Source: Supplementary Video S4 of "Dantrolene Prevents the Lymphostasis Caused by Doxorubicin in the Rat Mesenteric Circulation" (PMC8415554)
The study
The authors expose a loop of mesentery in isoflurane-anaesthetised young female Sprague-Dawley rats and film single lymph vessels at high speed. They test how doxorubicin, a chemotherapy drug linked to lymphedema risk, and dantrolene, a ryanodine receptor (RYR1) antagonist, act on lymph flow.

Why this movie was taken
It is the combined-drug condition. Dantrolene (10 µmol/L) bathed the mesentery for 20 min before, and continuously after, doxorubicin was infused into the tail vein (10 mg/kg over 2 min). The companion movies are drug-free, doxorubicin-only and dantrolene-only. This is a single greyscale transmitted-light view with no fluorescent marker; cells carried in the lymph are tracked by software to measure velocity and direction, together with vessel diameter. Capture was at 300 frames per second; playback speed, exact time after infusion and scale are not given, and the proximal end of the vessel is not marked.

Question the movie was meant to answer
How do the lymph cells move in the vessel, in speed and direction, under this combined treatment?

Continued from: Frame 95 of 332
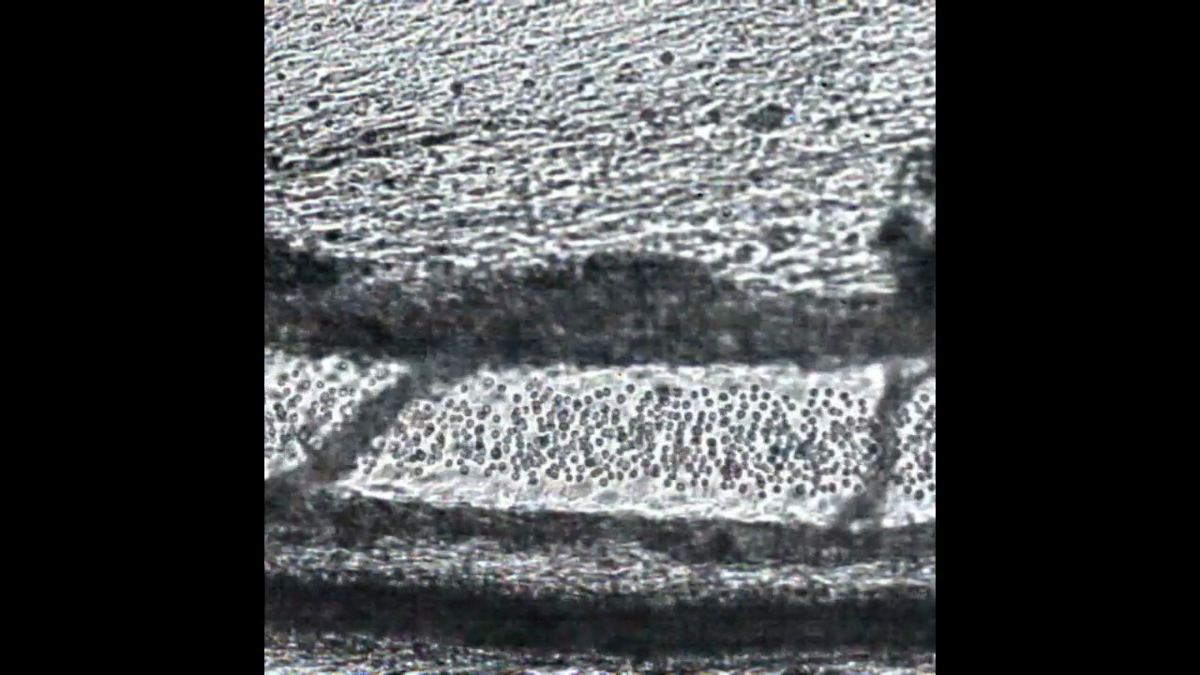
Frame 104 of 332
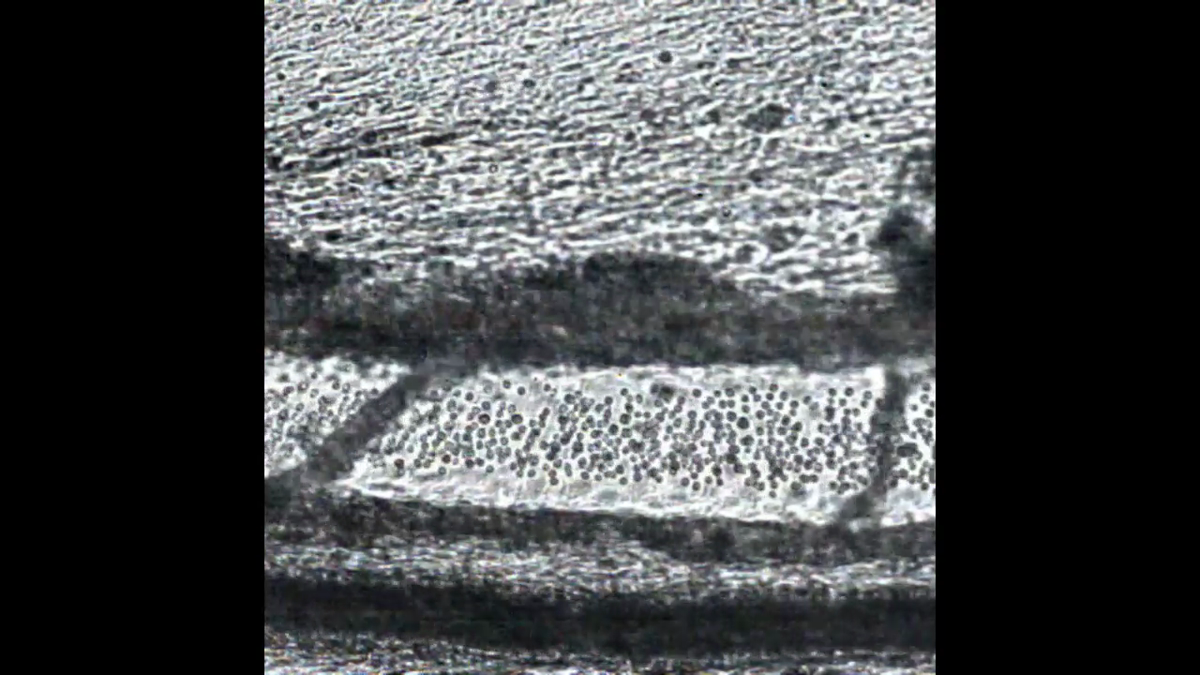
The lymph keeps moving toward the steep crossing vessel, but its plateau is giving way to gradual braking. Matched upper-edge cells need nine steps to advance about two and a half diameters, only slightly more than they had just covered in six, and lower-edge cells manage about two. A large dark mid-lumen cell gains almost two diameters per step at first. A similar dark cell or small clump, possibly the same one, later emerges beyond the steep vessel and gains only about one diameter in the last step. If so, central speed has roughly halved to about 2 mm/s under the earlier assumptions. Its passage past this crossing vessel supports a blood vessel overlying or underlying an open lumen, rather than a valve.

The lumen's narrowing slows in step with the cells and leaves it only about 2% wider than in the lull. Flow that falls in proportion to the rate of narrowing supports recoil of a nearly spent distension. This phase has already lasted about 100 ms, longer and gentler than the opposite surge. Edge cells have retraced roughly four-fifths of their outward path, so little net transport is evident so far.

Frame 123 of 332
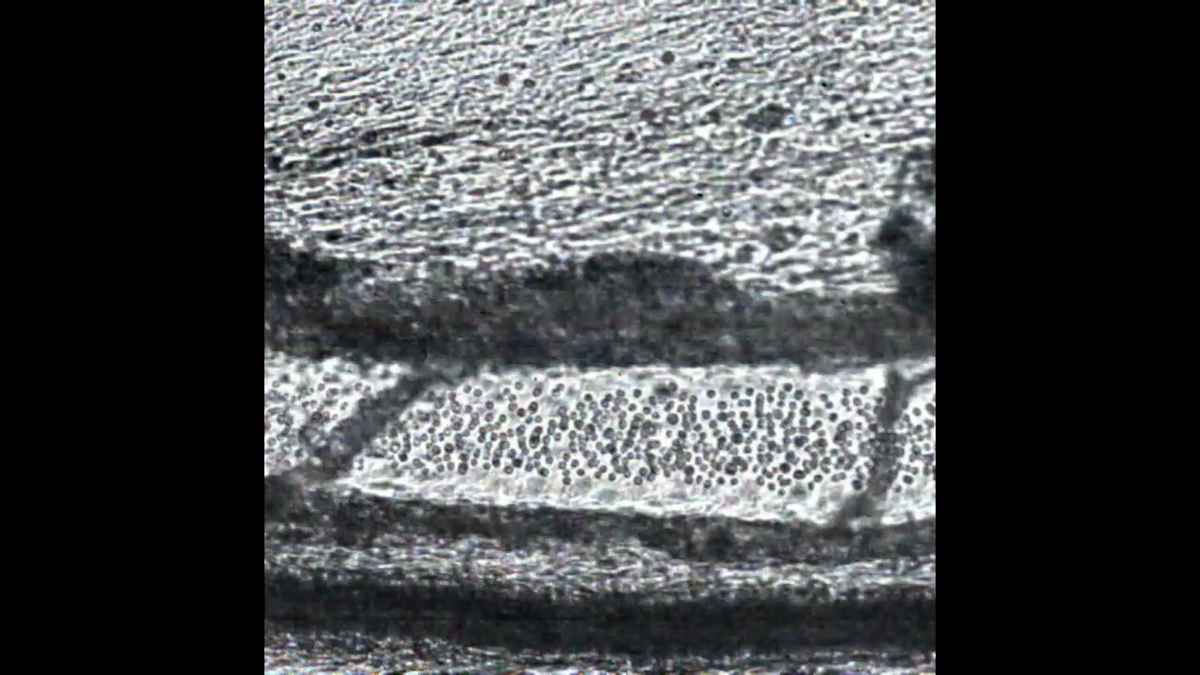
The lymph is coasting down to a near-standstill, still creeping toward the steep crossing vessel. Matched upper-edge cells advance only about two diameters over nineteen steps, with more than half of that in the first nine. Dark mid-lumen cells followed near the end gain roughly a fifth of a diameter per step, about 0.4 mm/s under the earlier assumptions, compared with about 2 mm/s before. The fast core has therefore lost most of its lead over the wall layers, as expected when the driving pressure difference fades.

The lumen is now within about 1% of its width in the lull and is narrowing only slowly, so the recoil is nearly exhausted. Edge cells have retraced roughly nine-tenths of their outward path, so this cycle has mostly returned lymph to its start, at least along the walls.

If every captured frame is shown, about 250 ms have passed since the outward surge began, without a second surge. That is longer than a heartbeat in isoflurane-anaesthetised rats, about 200 ms [PMC5668264], so the heart is an unlikely source of this large swing. A breath or a slower remote pressure change regains weight.

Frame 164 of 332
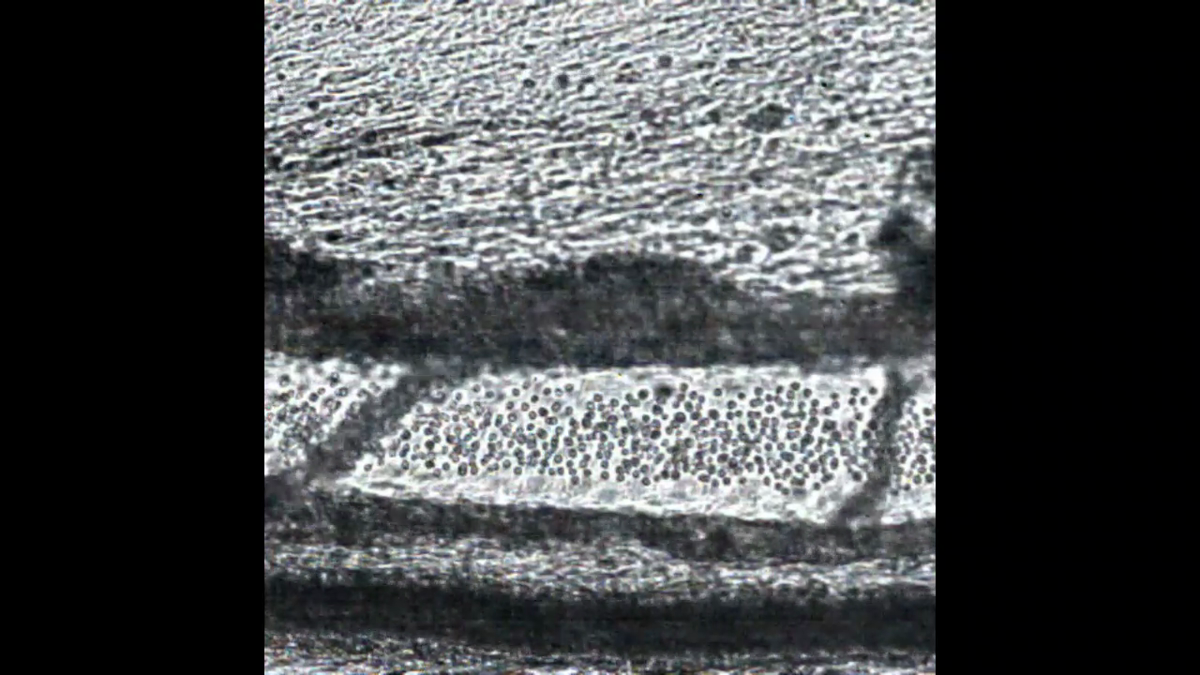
The lymph settles into a second lull, with the returning flow spent and no new surge. Matched edge cells keep their neighbours and drift only about one diameter farther toward the steep crossing vessel over forty-one steps, mostly in the first half. Mid-lumen cells show no fast stream.

The outermost upper-edge cells are now back within a fraction of a diameter of where they stood before the surge, with their spacing still recognisable, and the lumen has returned to its starting width. A quick filling followed by a slow, almost complete return resembles distension and elastic recoil more than pumping, although the central lymph could still have gained some ground.

If no frames were skipped, about 390 ms have passed since the surge began, roughly two heartbeats at typical rates under isoflurane. An arterial pulse is therefore an unlikely cause of the large swing; a breath, gut movement or remote lymphatic or valve event fits better.

The steep vessel's column changes, and a dark dot, perhaps a red cell in a capillary, shifts along one line in the mesentery, so blood probably keeps flowing beside nearly still lymph.

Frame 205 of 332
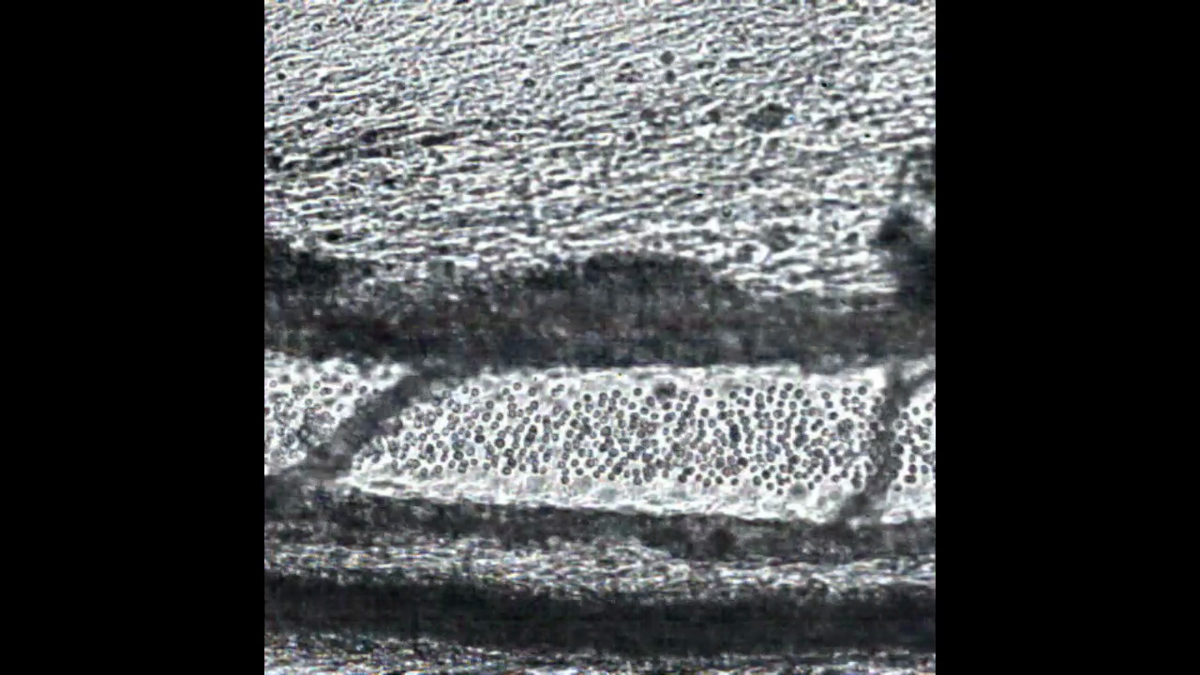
The lymph leaves its lull with a small push toward the oblique crossing vessel, rests, and then wobbles. The push builds over about the first third of the interval and ends abruptly. It carries edge cells about one to one and a half diameters and mid-lumen cells at least two to two and a half, with some central cells going farther. For the next fifteen or so frames the whole packed lumen holds its pattern. It then jerks a fraction of a diameter toward the steep vessel and immediately starts back toward the oblique one.

The lumen stays within about half a percent of its resting width, so these shifts involve almost no filling or squeezing of this segment. They are far smaller than the first surge and follow one another within about 100 ms if no frames were skipped. That is quick enough for transmitted arterial pulsation, whereas the first surge with its distension came from something larger and slower. One small push and one wobble cannot yet establish a rhythm.

The red-cell columns in the crossing vessels keep changing, so blood flow probably continues.

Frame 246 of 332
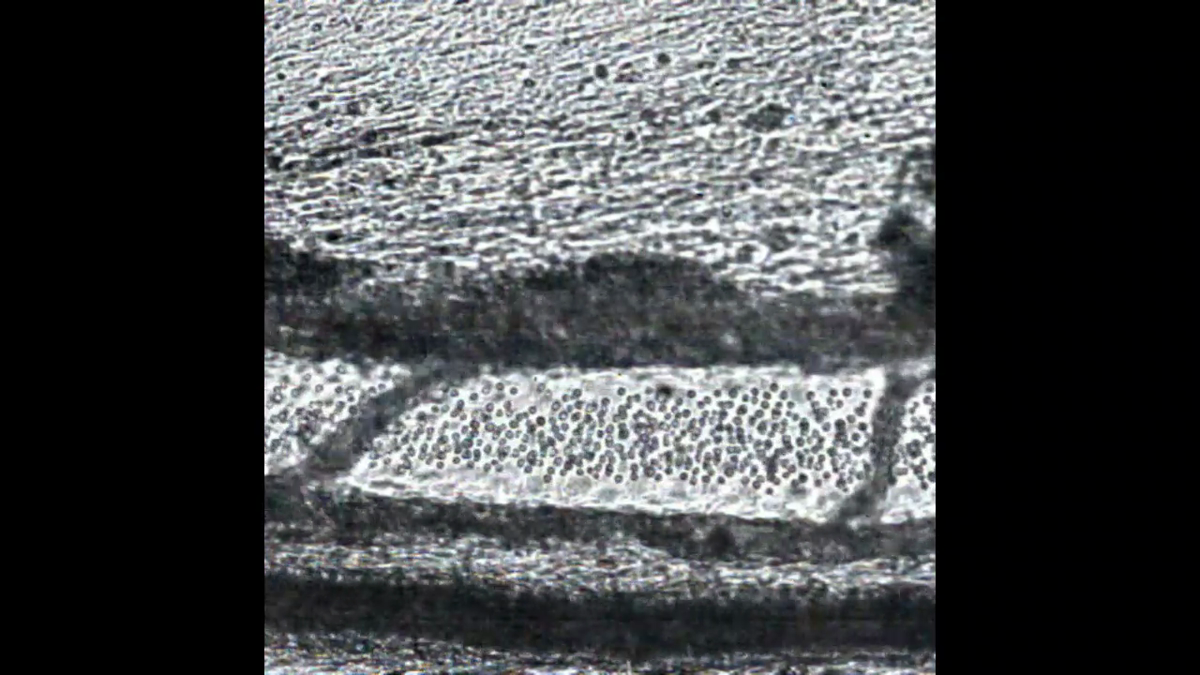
The lymph rocks gently and is then pushed toward the oblique crossing vessel more firmly. Over roughly the first third of the interval the cells finish a small excursion toward the oblique vessel and ease back toward the steep one, by about half a diameter at the edges and one near mid-lumen. They hold still briefly. In the last dozen steps edge cells shift about two diameters and the core at least three, with the core again outrunning the wall layers.

The lumen keeps its width to within about 1% and does not distend as it did in the first surge, so this is a smaller push of a different kind.

If every captured frame is shown, this push peaks about 0.2 s after the previous firm one, with a weaker one between them. That matches the heart rate of about 300 per minute reported for isoflurane-anaesthetised rats [PMC5668264]. Pulsation passed from the neighbouring arteries is therefore my leading guess for these small shifts, with a double wave in each beat. Two firm pushes alone cannot prove a rhythm.

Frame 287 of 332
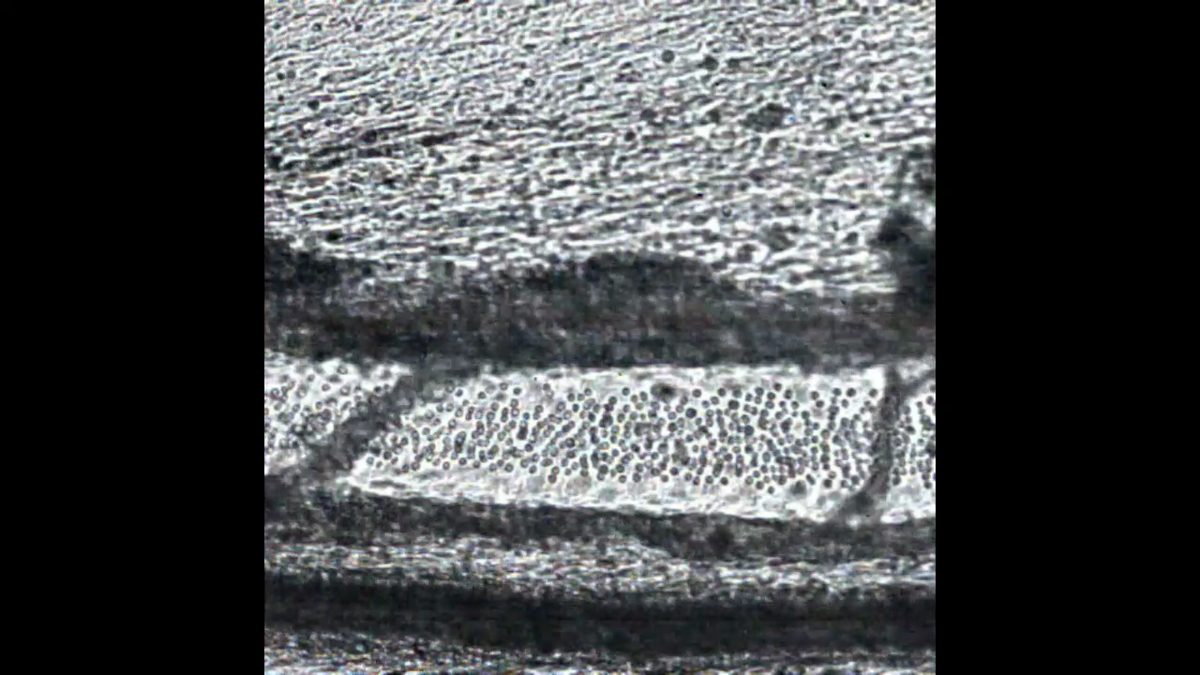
The push toward the oblique crossing vessel ends within the first few steps and does not grow into a repeat of the first surge. The lymph rebounds toward the steep vessel by less than a diameter at the edges and a little over one near mid-lumen, rocks back slightly, eases forward once more, and comes nearly to rest. Edge and mid-lumen cells turn together, with the core making the larger swings, so the whole column is being rocked.

The lumen keeps its width within about half a percent, so neither contraction nor distension of this segment accompanies the rocking.

The weak rock toward the oblique vessel falls roughly 0.2 s after the last weak one if no frames were skipped, so firm and weak pushes seem to alternate at one heartbeat spacing. This strengthens transmitted arterial pulsation as the source of the small movements, although the pressure in those arteries is not recorded here.

Outside, the steep vessel's dark column thins and a dark dot, probably a red cell in a capillary, advances many cell diameters through the mesentery, so blood is probably still flowing.

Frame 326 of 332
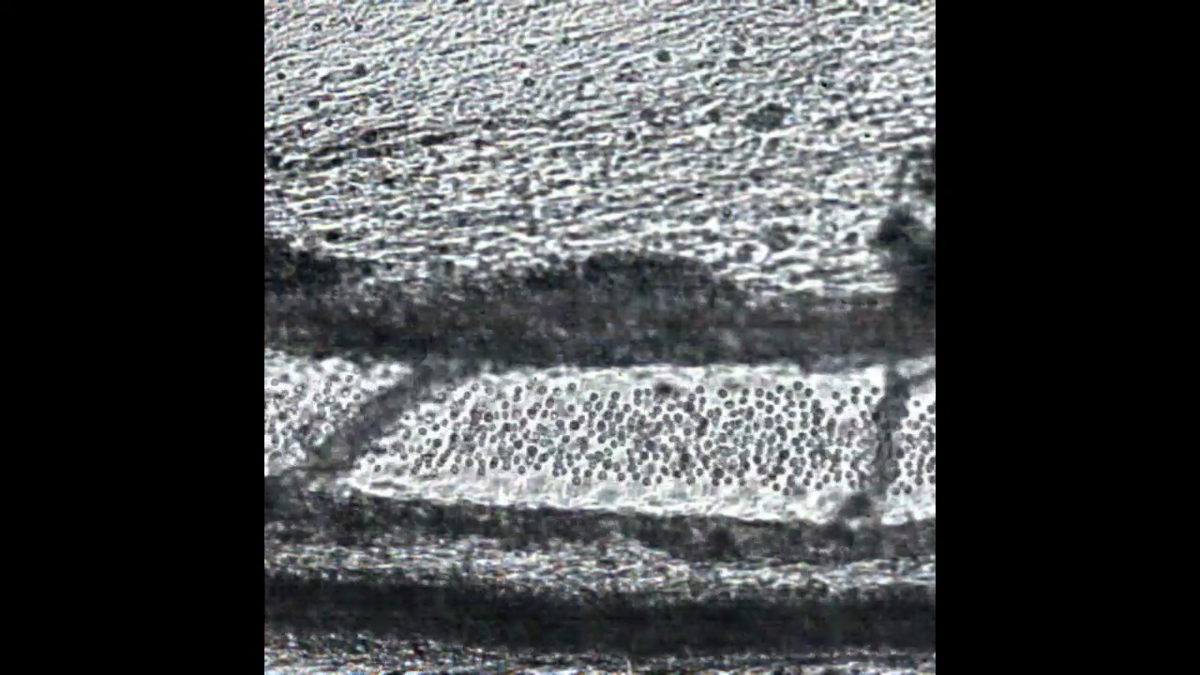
The lymph is rocked once more toward the oblique crossing vessel, rests, and then launches into a strong run toward the steep one as the segment widens again. The rocking push carries edge cells about one diameter and the core about two. It comes 0.2 s after the previous firm push if no frames were skipped, the third at this spacing, which supports a heartbeat rhythm. The packed lumen then holds its pattern for about ten steps.

In roughly the last ten steps the cells accelerate toward the steep vessel. Matched edge cells cover about three diameters in the final seven steps and reach roughly 1.6 mm/s under the earlier assumptions, about twice the first return plateau and close to the first surge. The lower wall bows outward and the lumen gains about 2%.

This distension starts about 0.9 s after the first one began, near the 60 breaths per minute reported under isoflurane [PMC5668264], so breathing is a good candidate for the large swings. The flow nevertheless runs opposite to that of the first distension, so lymph now probably enters from the oblique side.

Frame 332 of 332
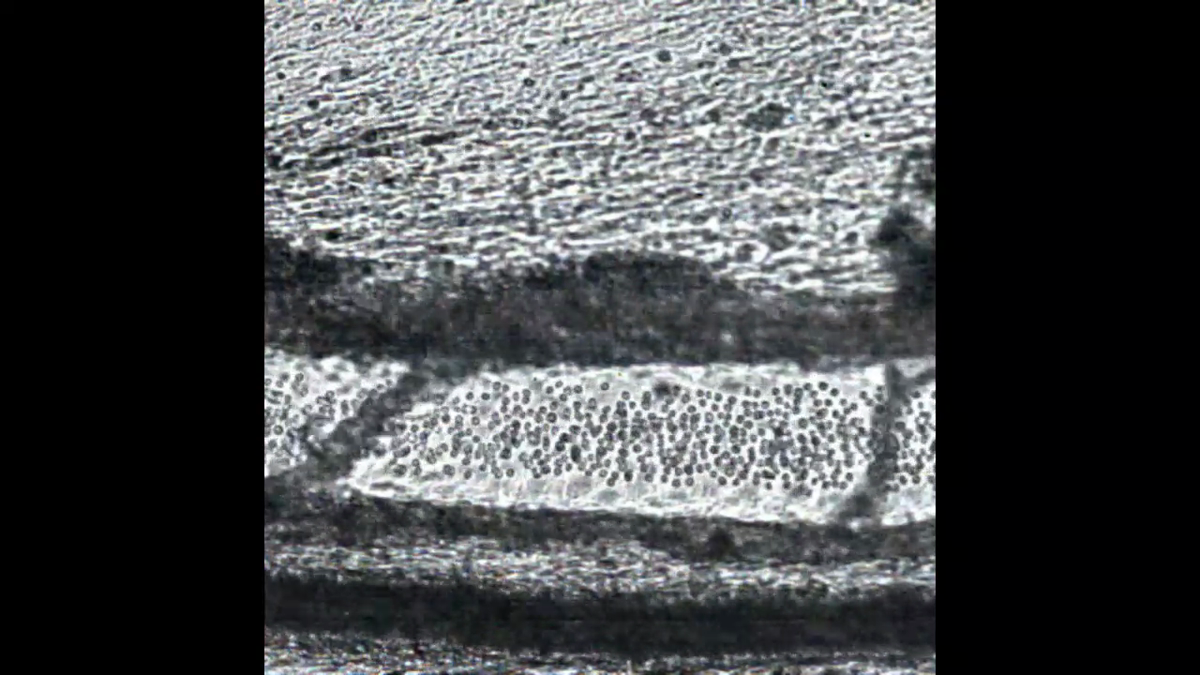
The lymph is still running toward the steep crossing vessel when the movie ends, but it is already braking. Matched upper-edge cells keep their pattern and advance about three diameters over six steps, covering over twice as much in the first step as in the last, so edge speed falls from about 1.6 to 0.8 mm/s under the earlier assumptions. Lower-edge cells follow the same way, but the core rearranges too much to give a central speed.

The lumen keeps widening, to nearly 4% above its narrowest resting width, so the segment is being filled and this run is not elastic recoil. Edge cells have gone beyond what the small pushes displaced and now lie about three diameters or more on the steep side of where they stood before the first surge.

Over the clip, roughly 1.1 s if no frames were skipped, lymph under both drugs alternates direction, with two distensions and small rocking between them. That could be too short to include a full lymphatic beat. Forward direction and dantrolene's contribution need the marked vessel orientation and companion movies.

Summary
A mesenteric collecting lymphatic carries lymph crowded with small round cells, probably lymphocytes. In such vessels generally, calcium-driven muscle contraction and one-way valves move lymph forward. Here the segment shows no active-looking squeeze. It is passively widened twice, once with a slow return to its starting width, so pressure or movement from elsewhere probably drives its flow.

Times assume every captured frame is shown. Lymph nearly rests at about 0.16 s, then surges toward the oblique crossing vessel, with the edge cells fastest near 0.2 s, while the lumen widens by about 7%. It stops at full width, reverses at about 0.25 s, and streams toward the steep crossing vessel as the lumen narrows, reaching a lull by 0.55 s. The outermost cells are then back almost where they started. From about 0.55 to 1.0 s the lymph only rocks, with firm pushes toward the oblique vessel near 0.59, 0.79 and 0.99 s and weaker ones between them, and almost no change in width. From about 1.05 s it runs strongly toward the steep vessel while the lumen widens again, and it is already slowing when the movie ends at 1.1 s. The core outruns the wall layers whenever both can be tracked in the faster phases.

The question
The movie answers this partly. Under doxorubicin plus dantrolene, the cells move back and forth between near-rests. Frames 48–72 show the first surge and distension, 73–123 the reversal, return and braking, 123–164 the lull, 164–314 the rocking, and 315–332 the last run. Assuming 6–8 µm cells and no skipped frames, edge cells peak near 2 mm/s toward the oblique vessel; they hold about 0.8 mm/s during the return and reach about 1.6 mm/s in the last run. Central cells reach at least about 7 and 4 mm/s in the two directions; peaks were too crowded to track. Edge cells end about three diameters or more toward the steep vessel. Forward direction and any protection by dantrolene remain unanswered without vessel orientation, calibrated timing and scale. Reversals also occur in a companion movie, so reversal alone does not identify this treatment.

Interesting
1. The first surge widens the lumen, and the return slows in proportion to the rate of narrowing until both cells and wall are back at their start. This fits filling of a compliant segment followed by elastic recoil. Confidence is moderate, because flattening of the tissue could also widen its projection. Filming neighbouring segments and valves with pressure recordings would test this.

2. Two rhythms may be superimposed. The small pushes recur about every 0.2 s, and the two distensions start about 0.9 s apart; reported rates under isoflurane are about 300 heartbeats and 60 breaths per minute [PMC5668264]. A companion movie shows brief wall shifts at a similar slow spacing. I am fairly confident of the heartbeat match, less so of breathing, because only two distensions were filmed and the flow ran opposite ways. Longer recordings synchronised with ECG and respiration, with brief ventilator pauses, would separate these.

3. Cells are sparse beside the lower wall and separate in the lumen, with no obvious adhesion. Flow may push them inward, or the thinner optical depth of a round vessel may only make the margin look empty. Confidence in the cause is low. Depth-resolved imaging of labelled lymphocytes, with plasma tracers, would tell them apart.

